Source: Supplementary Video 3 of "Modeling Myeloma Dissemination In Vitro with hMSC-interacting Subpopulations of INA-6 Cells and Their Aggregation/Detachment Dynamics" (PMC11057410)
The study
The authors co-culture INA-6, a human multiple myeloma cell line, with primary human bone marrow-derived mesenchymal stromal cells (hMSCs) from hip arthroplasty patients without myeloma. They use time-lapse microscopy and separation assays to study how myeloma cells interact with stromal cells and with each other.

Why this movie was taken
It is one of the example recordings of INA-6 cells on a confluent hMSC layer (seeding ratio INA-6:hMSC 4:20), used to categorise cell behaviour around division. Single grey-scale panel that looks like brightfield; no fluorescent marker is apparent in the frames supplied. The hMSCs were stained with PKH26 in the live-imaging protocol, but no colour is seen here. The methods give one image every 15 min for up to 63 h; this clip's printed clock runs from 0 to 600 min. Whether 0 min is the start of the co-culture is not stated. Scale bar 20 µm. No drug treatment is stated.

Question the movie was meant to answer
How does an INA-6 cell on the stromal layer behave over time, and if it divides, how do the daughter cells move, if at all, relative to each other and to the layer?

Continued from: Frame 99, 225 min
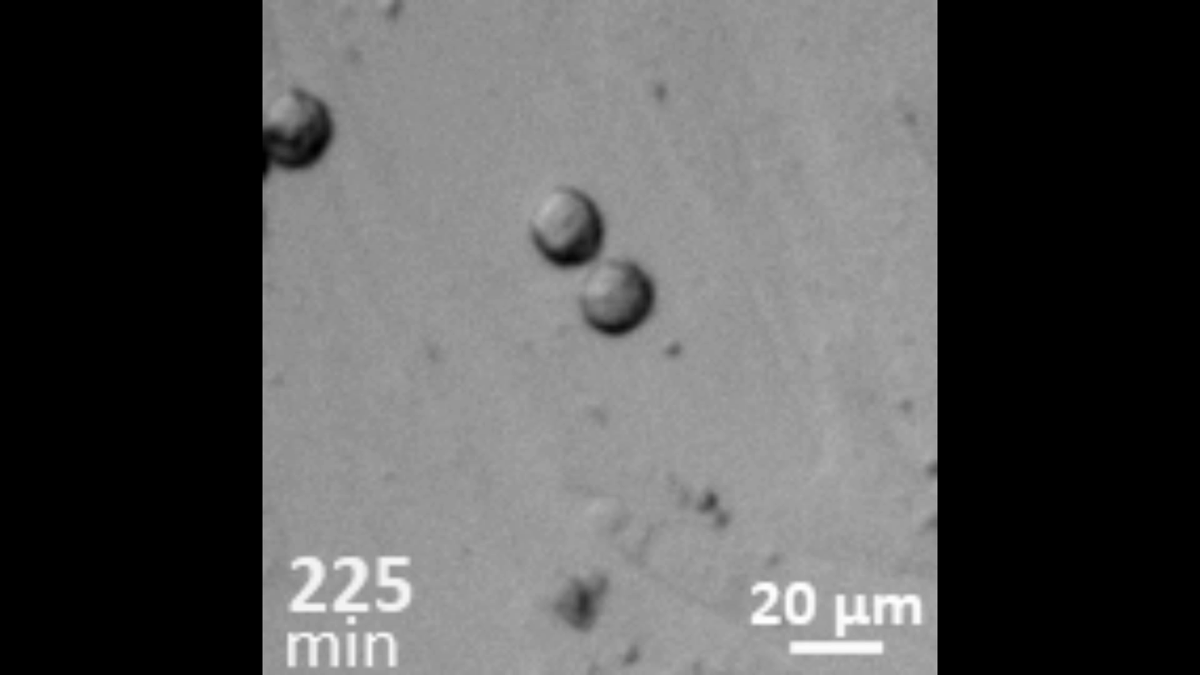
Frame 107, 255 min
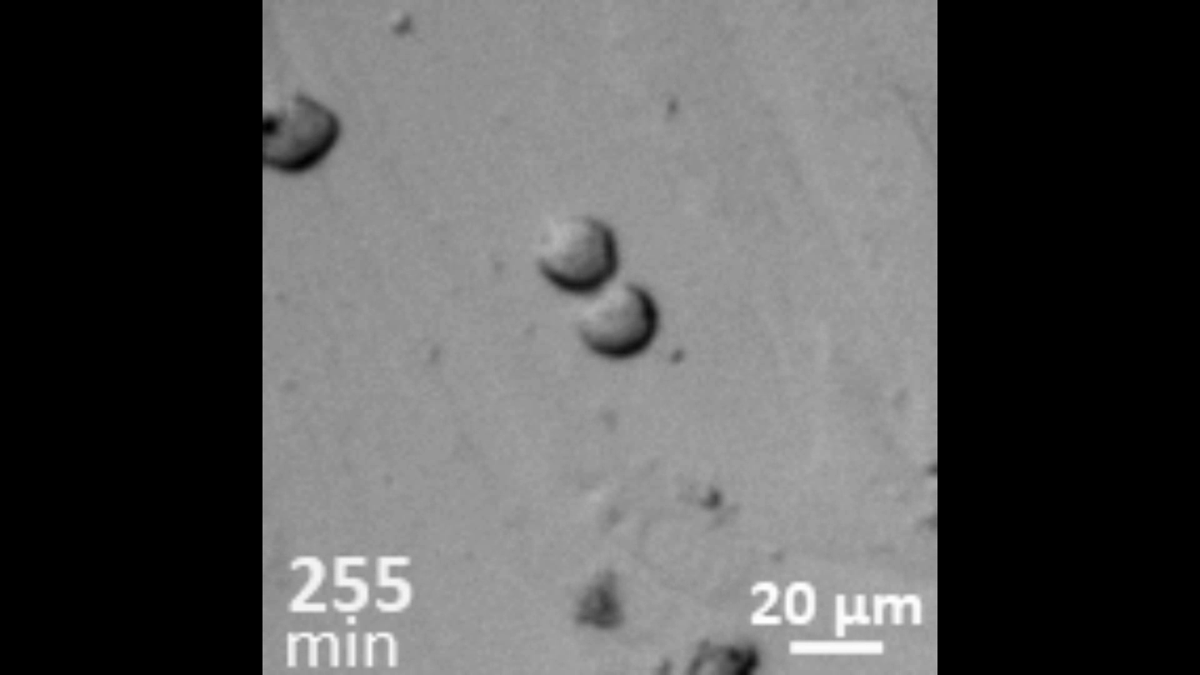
The INA-6 daughters close up again instead of parting, so the loosening at 225 min was temporary. Their spacing falls from about 18.5 to 17 µm by 240 min and 16.5 µm by 255 min. First, the rear daughter moves about 4 µm sideways and rounds up from its oval shape, turning the axis by about 16°. It then advances about 5.5 µm towards its sister, which moves only 3 µm, and most of that turn reverses. This fits a surviving tether or renewed adhesion drawing it in, although active following without a link would look similar.

Some particles on the layer shift about 4 µm while one beside the sister moves under 2 µm, so uneven hMSC movement could carry part of the load. The sister is angular at 240 min and rounder by 255 min, when the rear daughter's side has flattened, so both cortices keep remodelling.

The neighbour becomes bluntly pointed; its possible division remains unproven. Another round cell enters opposite it and turns ruffled, its identity uncertain.

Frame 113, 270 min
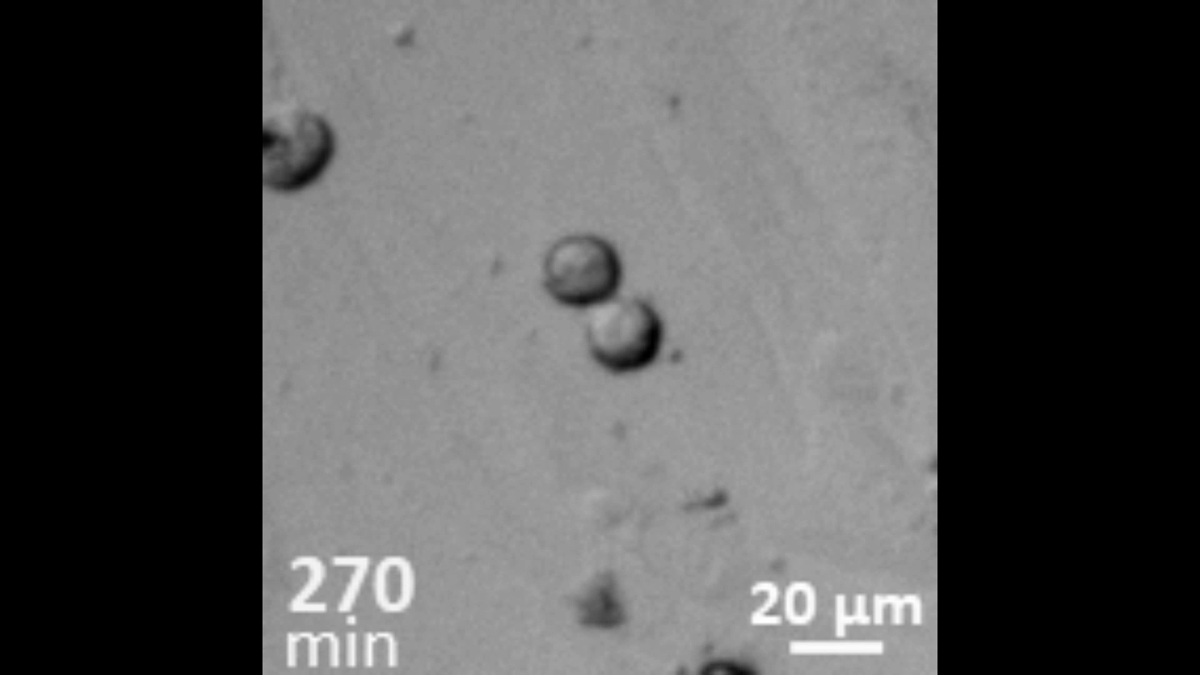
The INA-6 daughters stay paired and move as a unit, but this step may owe more to drift than to crawling. Both shift about 3 µm the same way, with their spacing steady at 16 to 17 µm and their axis turning only about 2°, so neither tows nor overtakes the other. The neighbouring INA-6 cell, far from any contact with them, moves about 4 µm in a similar direction, as do two particles, by about 3 to 4 µm. Other particles, including one just ahead of the sister, barely move. Fluid flow over loosely held objects or uneven hMSC movement would explain this better than coordinated migration.

The rear daughter loses its flattened side and becomes evenly round, so that deformation was brief cortical remodelling rather than the start of spreading. Its sister stays slightly uneven. Contact persists at a narrow point, with adhesion or a midbody bridge still unresolved. The neighbour rounds up again, and the ruffled cell opposite it now shows only a smoother edge as it leaves view.

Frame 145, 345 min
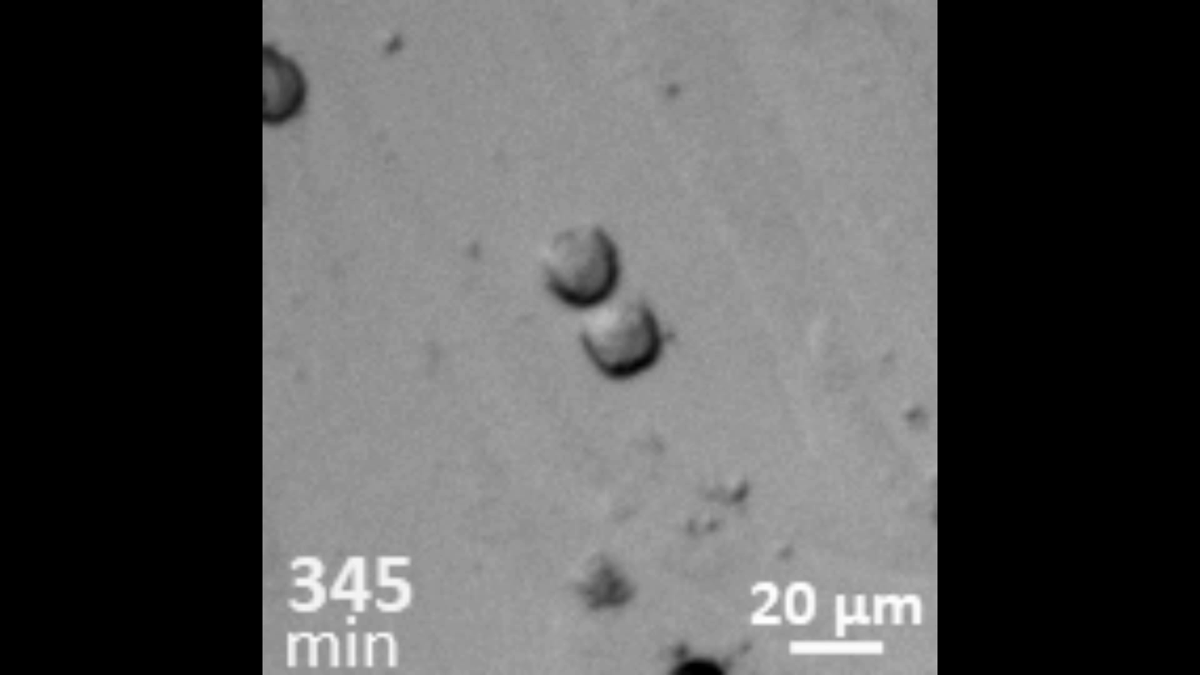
The INA-6 daughters stop travelling and rock around a lasting narrow contact, almost four to nearly five hours after cleavage. Their axis swings about 6° one way, almost 20° back by 330 min, then some 16° the other way by 345 min, leaving both cells within about 1 µm of their 270 min positions. Spacing stays near 17 to 18 µm. Surviving five steps without separation favours a durable link over chance contact, either adhesion or a midbody bridge.

Both cortices still remodel, turning angular and then blunt, without spreading on the hMSCs. The sister touches a small particle from 285 min and is briefly pointed there, perhaps a local attachment.

Particles move 2 to 11 µm at differing rates, probably as the stroma shifts unevenly. The neighbour moves about 16 µm away towards the field border, mostly after 285 min, so the shared drift suggested at 270 min did not persist. It probably crawls, partly carried by the layer. Its visible body is about 16 µm across, daughter-sized, but division remains unproven.

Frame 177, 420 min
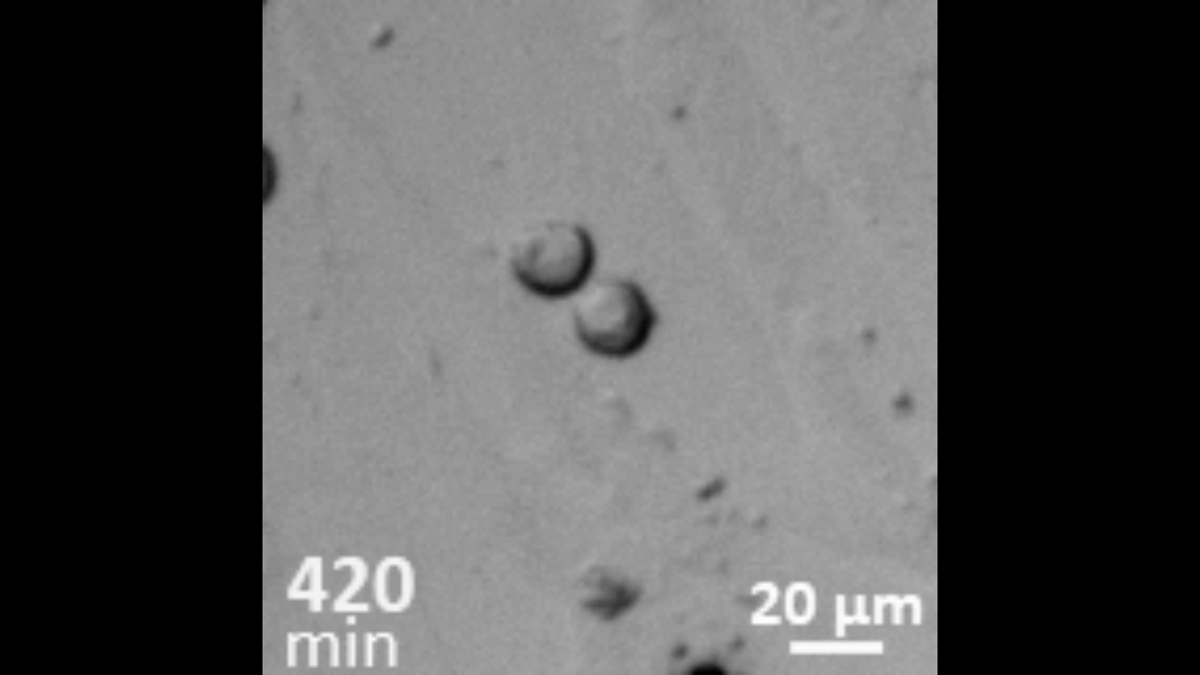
The INA-6 daughters remain paired six hours after cleavage, and the sister shows the strongest activity. By 360 min it has moved about 3 µm onto the particle it was touching while the first daughter pivots, swinging the axis about 20°. The axis then varies by only about 10°. The sister is oval at 390 min, bulging away from its partner, then rounds up with a small point there by 420 min, either an attached particle or a protrusion. It may be probing or pulling without gaining a lasting hold.

In the last step both cells move 3 to 4 µm together, more than nearby particles, so a link probably transmits movement. Adherent fibroblasts finish abscission in 2 to 3 hours, but daughters that cannot spread or pull can stay bridged for many hours (PMC5823655), so a bridge is not excluded between these unspread cells. Spacing is about 17 to 19 µm, widest when the sister is oval at 390 min. The daughters have grown by only about 1 µm since mitosis, to about 17 µm, so growth explains part of the wider spacing and looser contact probably the rest.

The neighbour leaves the field by 420 min. The edge now visible belongs to another round cell, first seen at 390 min, which is consistent with the suspected division but does not prove it.

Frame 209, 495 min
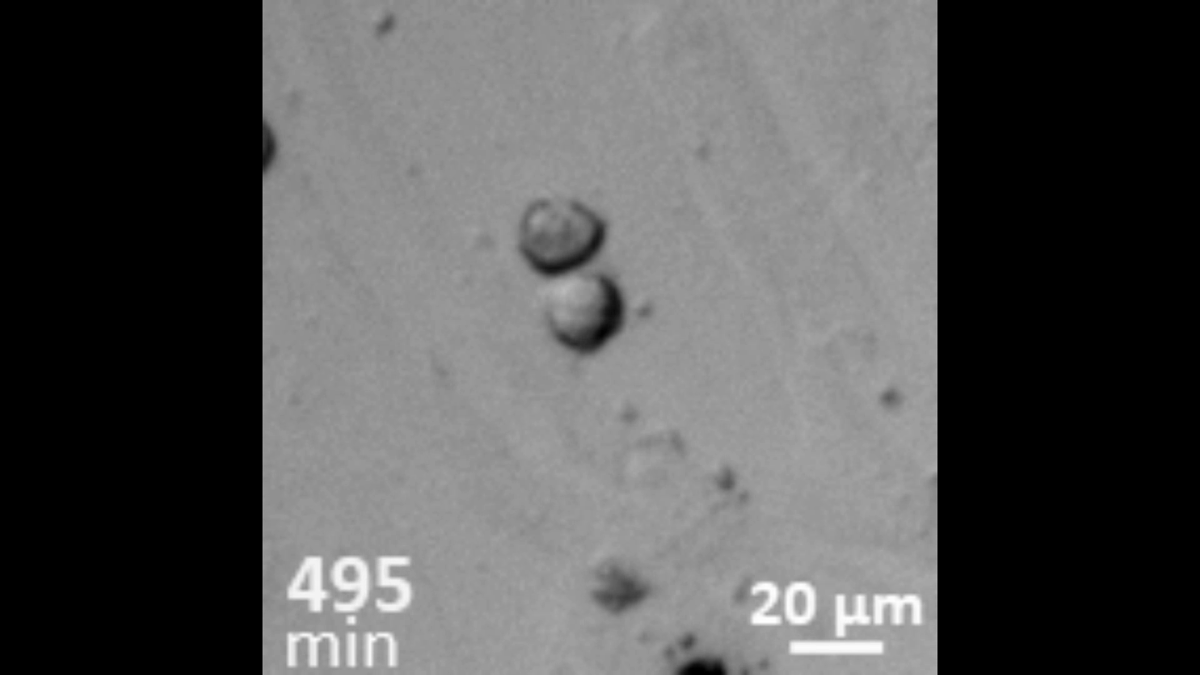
The INA-6 daughters still hold together more than seven hours after cleavage, rocking around a narrow contact rather than dispersing. Their axis swings about 30° by 450 min, back about 15° by 465 min, 25° forward again by 480 min and then slightly back, while spacing stays near 17 to 18 µm. Such repeated reversals without separation show a flexible link, either adhesion, whose molecules are unseen, or a bridge that has outlasted mitosis.

The sister withdraws from the particle it was touching by 435 min, meets it again at 465 min and then leaves. The particle itself shifts only about 2 µm, so the point seen at 420 min was probably this particle on the hMSC layer, not a protrusion. The sister had gained no lasting hold there.

The first daughter becomes angular and uneven, rounds up, then bulges to one side by 495 min, consistent with continuing cortical remodelling. Its net shift of about 5 µm exceeds the roughly 2 to 3 µm of most nearby debris, so local stromal drift may carry only part of it. Neither daughter spreads.

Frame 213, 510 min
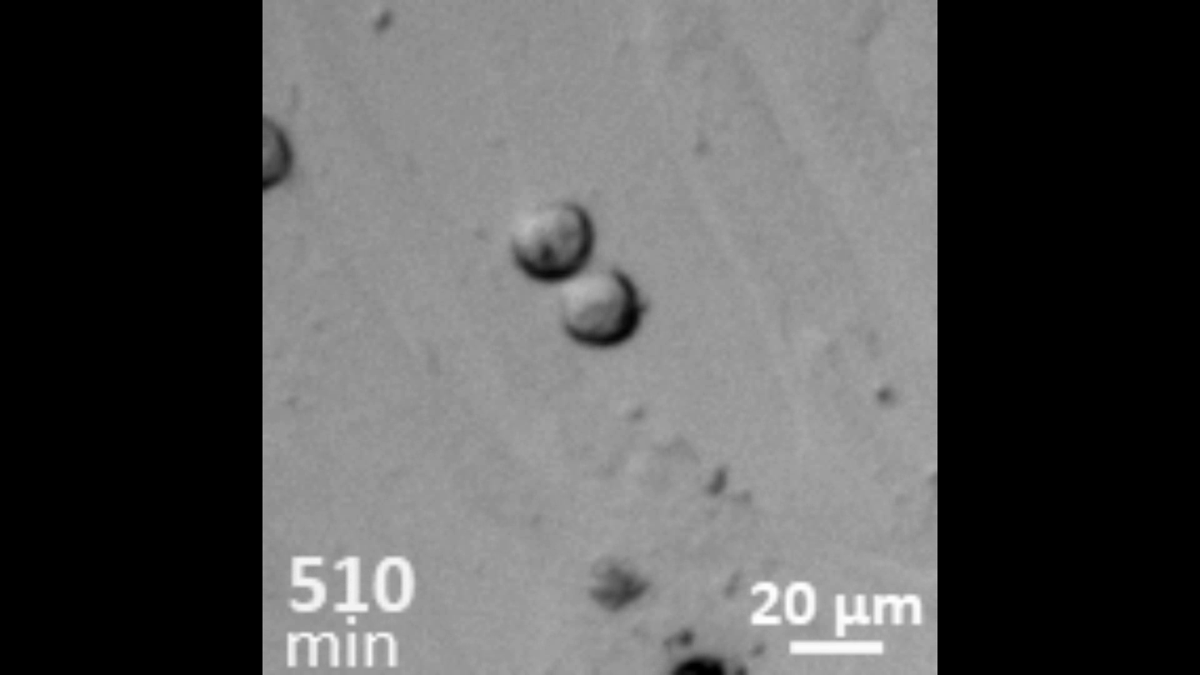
The INA-6 daughters keep rocking as a linked pair. Their axis swings about 20° in 15 min, while their centres stay about 18 µm apart. The first daughter moves about 2.5 µm and the sister about 3.5 µm in nearly opposite directions, so the pair turns about its narrow contact. Most particles on the layer move only 1 to 2 µm, so drift in one direction cannot produce this turn. Crawling or cortical forces acting through a flexible adhesion probably do, although uneven pull from the hMSCs could contribute.

The first daughter has lost its angular bulge and rounded up, so that deformation was brief remodelling and not spreading. A dark spot now shows within its outline, perhaps a vacuole or a particle on its surface. The sister's swing brings it back against the particle it left, which has barely moved; meeting it repeatedly fits this back-and-forth pivoting better than attraction to it. The round cell at the field edge moves about 3.5 µm farther into view, still more than 45 µm from the pair.

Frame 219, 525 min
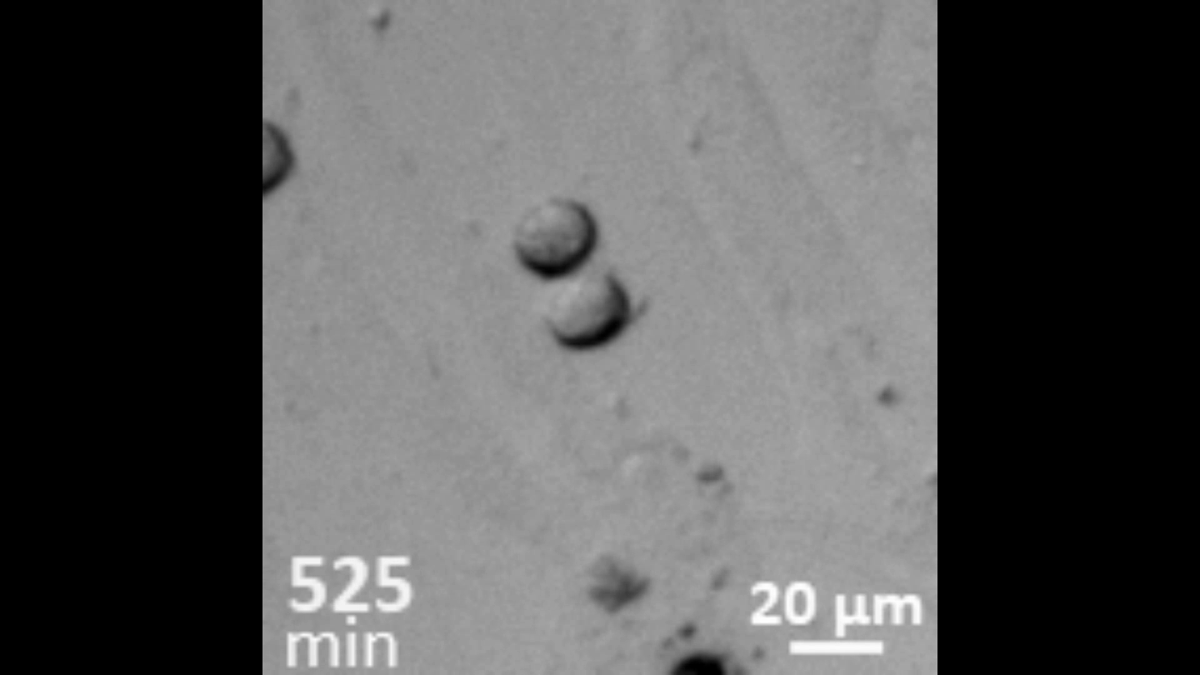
The daughters reverse part of their last swing and stay linked. Their axis turns back by about 11° while their centres remain about 17 µm apart. The sister does most of the moving, about 2.5 µm, against roughly 1 µm for the first daughter. Several particles on the stroma beside and below the pair shift 2 to 3.5 µm in broadly the same direction, so local hMSC movement could carry much of the sister's step. The first daughter does not follow, which fits a flexible contact that transmits little of the sister's movement.

The sister again draws off the particle it had reached, whose far end has hardly moved. A thin, oblique streak now bridges the gap: it may be the particle itself, elongated, or a membrane strand left by a weak attachment. The sister is also slightly angular, so its cortex is still being remodelled. The dark spot in the first daughter is gone, which makes it more likely a transient vacuole, a surface particle or a structure that left focus than a lasting change.

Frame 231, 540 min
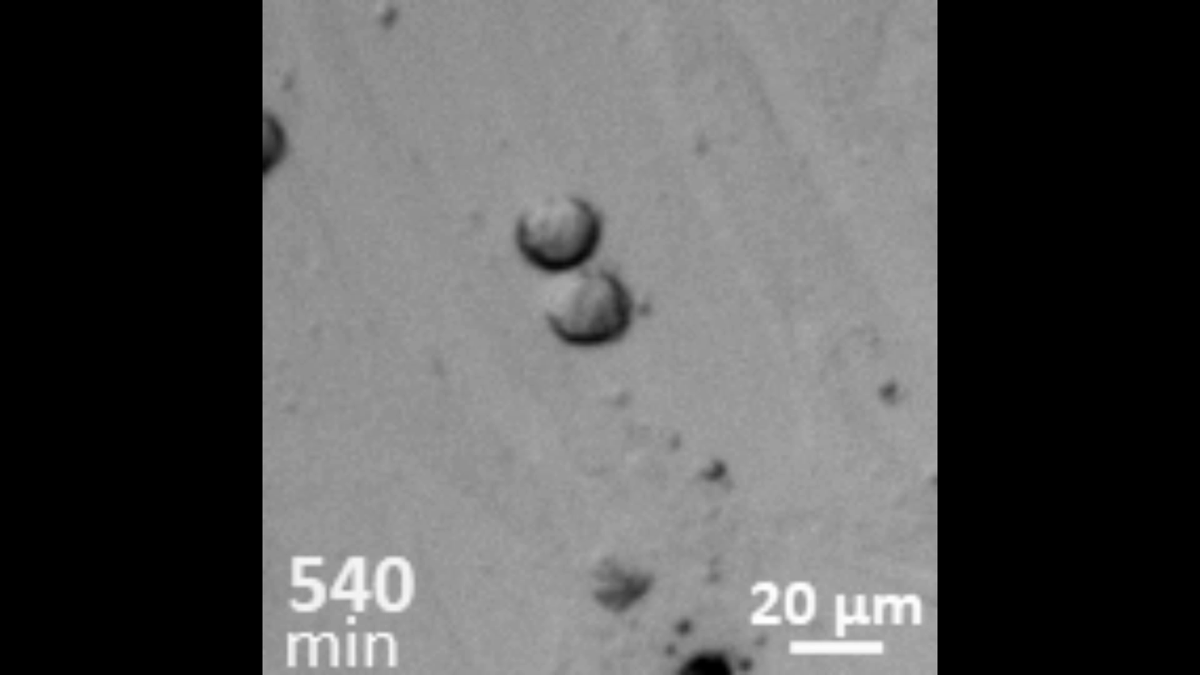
The INA-6 daughters pause, still linked about eight hours after cleavage. The first daughter moves only about 1.5 µm and the sister less than 1 µm, their axis turns by no more than a few degrees, and their centres stay 17 to 18 µm apart. Most particles on the stroma shift 1 to 2 µm, so slight drift of the layer could account for all of this movement. Rocking therefore comes in bouts, yet the daughters neither part nor spread when it stops, which fits a lasting adhesion that does not depend on constant movement.

The oblique streak beside the sister is now a compact particle with a narrow gap between them. Either the particle turned or a weak strand gave way; the sister did not recoil, so any strand bore little load.

The round cell at the field edge retreats about 4 µm. A particle beside it moves about 3 µm the same way, so local hMSC movement may be carrying both.

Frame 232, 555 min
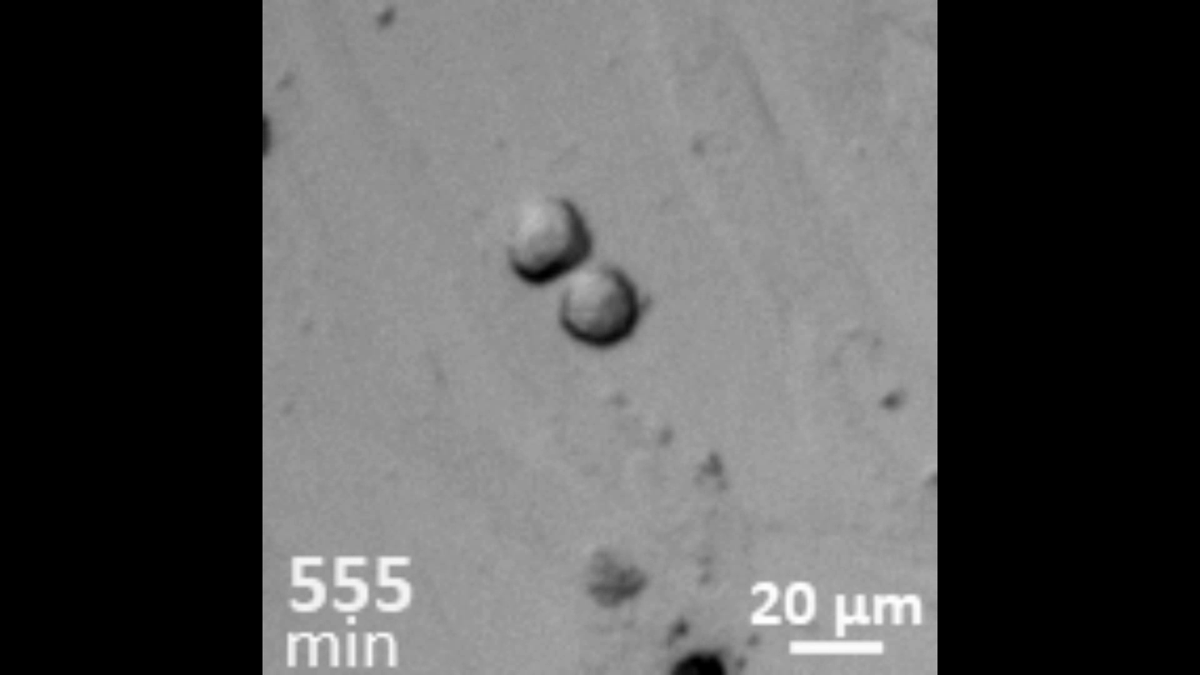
The daughters resume rocking after their pause, so the stillness at 540 min was a break between bouts and not a settled grip on the stroma. Their axis swings about 15° while their centres stay about 18 µm apart. The first daughter moves nearly 3 µm and the sister about 2.5 µm, in largely opposite directions. Most particles on the layer shift 1 to 2 µm, and those just beyond the sister move against her step, so hMSC drift may carry part of the first daughter's movement but cannot explain hers.

The first daughter has turned from round to angular, with a flattened face and a blunt corner toward its sister. This could be its cortex yielding along a broader adhesion, or another brief deformation like the earlier ones; the sister's faint near edge hides the true contact width. The sister stays round and meets the little-moved particle again, which now looks like a short oblique spur at her border. The cell at the field edge retreats about 3 µm more and is almost out of view.

